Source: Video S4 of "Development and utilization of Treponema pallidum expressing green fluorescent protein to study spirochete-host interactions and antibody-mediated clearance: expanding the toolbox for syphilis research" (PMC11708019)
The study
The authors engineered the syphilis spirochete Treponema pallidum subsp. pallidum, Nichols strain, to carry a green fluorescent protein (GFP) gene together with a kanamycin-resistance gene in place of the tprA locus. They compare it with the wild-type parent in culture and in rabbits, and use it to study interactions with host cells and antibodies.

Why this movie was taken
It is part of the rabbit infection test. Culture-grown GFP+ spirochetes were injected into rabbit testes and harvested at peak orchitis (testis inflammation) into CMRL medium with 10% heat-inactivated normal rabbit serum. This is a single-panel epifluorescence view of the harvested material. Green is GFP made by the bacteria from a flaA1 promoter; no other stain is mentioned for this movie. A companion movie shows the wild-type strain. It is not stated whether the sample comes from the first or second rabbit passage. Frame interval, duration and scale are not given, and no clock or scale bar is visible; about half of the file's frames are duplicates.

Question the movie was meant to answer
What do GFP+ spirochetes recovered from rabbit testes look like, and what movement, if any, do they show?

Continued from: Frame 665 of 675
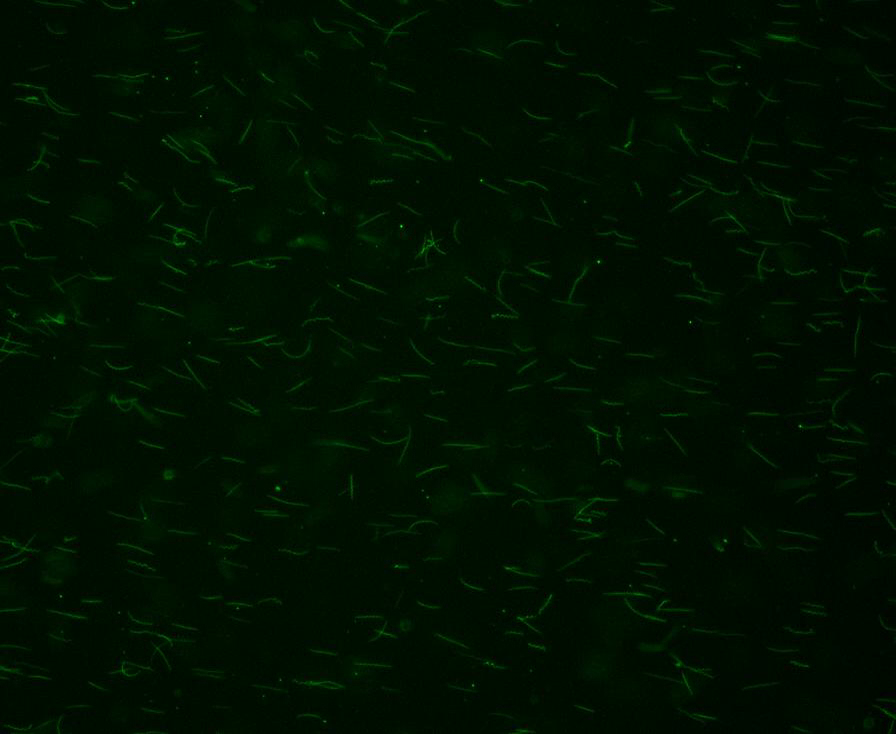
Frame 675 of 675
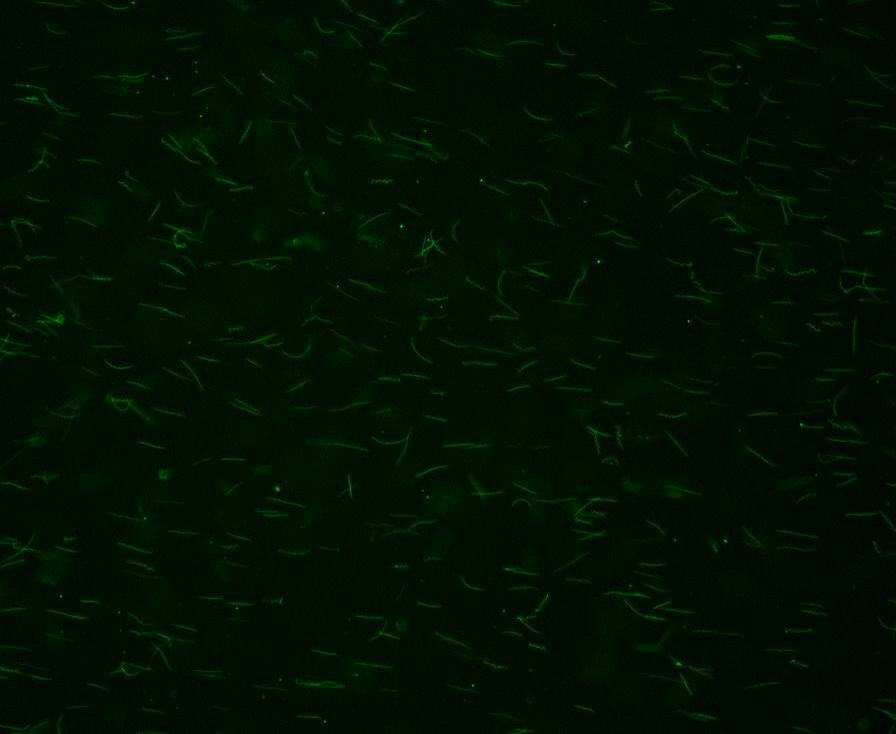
The spirochetes end the movie mostly in place, with settled bodies still flexing and wobbling rather than travelling. In this short interval a slanted, settled cell stays straight until near the end, then bows along its length while its neighbours hold still. Flagellar torque on a partly held body would probably do this, though rolling of an already curved cell could look the same. Nearby, a short tilted cell levels out, which either flagellar torque or a slight current could cause.

Several cells, some lying alone, now show a clearer fine wave without travelling. That fits a flat-wave body rolling on its axis, but small focus changes could also reveal it, so by itself it is weak evidence for motility.

The looped cluster and the round, blurred body move only slightly further the same way, so slow flow persists. Cells are now clearly dimmer than at the start, which probably reflects bleaching of GFP under the lamp rather than loss of expression. GFP-expressing cells from the testis end as they began: mostly held in place, with much local movement and little net travel.

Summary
*Treponema pallidum* grown in rabbit testis still makes detectable GFP from the flaA1 promoter, and its cells are slender, flexible and often finely waved. Most settled cells keep their places yet wobble sideways throughout, several times more than fixed bright dots; at least one in ten does so with a clear rhythm, and neighbours differ in period. In other work, spirochetes swim by rolling or undulating the body as periplasmic flagella turn (PMC7225975), so much of this is probably flagellar. Two cells also travel lengthwise across the drift, in opposite directions. One turns a cross into a T by frame 121, reaches the next cell by frame 223, stalls until about frame 340, slides again to about frame 450 and once more after about frame 600, covering nearly two body lengths. The other straightens from a kink near frame 100 and moves steadily until about frame 430, covering about two. Suspended cells, clusters and a ring-shaped body drift the same way from frame 1 to 675, the ring by about eight typical body lengths. Cell signal falls by nearly half, probably by bleaching. Frame timing is unknown, so speeds cannot be given.

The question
The movie answers partly. Appearance is clear: frames 1–675 show abundant GFP+ spirochetes, mostly separate and thin, some straight, waved, curved or looped, with a few crossed or clustered. Movement is of three kinds. In-place wobbling, rhythmic in some cells, runs through frames 1–675. Lengthwise sliding, intermittent in one cell (frames 41–223, 340–450, 600–675) and steady in another (about 100–430), probably reflects self-propulsion. Steady drift is better explained by flow, and some turning by shear. The movie cannot give swimming speed, viability or an exact motile fraction, because thermal trembling may add to the wobble and lack of travel may mean attachment. It also cannot show equivalence to wild type, or tell which rabbit passage these cells came from.

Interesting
1. Two cells travel in opposite directions through one current, one with stalls and one without. Surface contact may help flagellar torque become travel, and snagging or poorly coordinated polar flagella may stop it. Confidence is fairly high for self-propulsion, low for mechanism. Test by tracking cells beside passive beads with flow stopped, in thin and viscous media, and comparing a flagellar-motor mutant.

2. Several cells pivot with one end nearly fixed, and one drifts to a bright dot by frame 493, stays there by one pole for about 100 frames, then comes free. This could mean weak polar adhesion to glass or host material. Confidence is moderate for holding, low for a specific polar adhesin. Test on blocked and fibronectin- or laminin-coated glass, with stains for host material.

3. Many held cells wobble, and some alternate between fine-wave and straight outlines (frames 121–177 and 665–675). Flat-wave or helical bodies may be rolling while held by the glass. Confidence is moderate for motor-driven movement in the rhythmic cells, low for rolling in particular, because focus changes could mimic the outline change. Test with fast, timed, multi-plane imaging at high magnification, before and after collapsing the ion gradient that powers the motors.

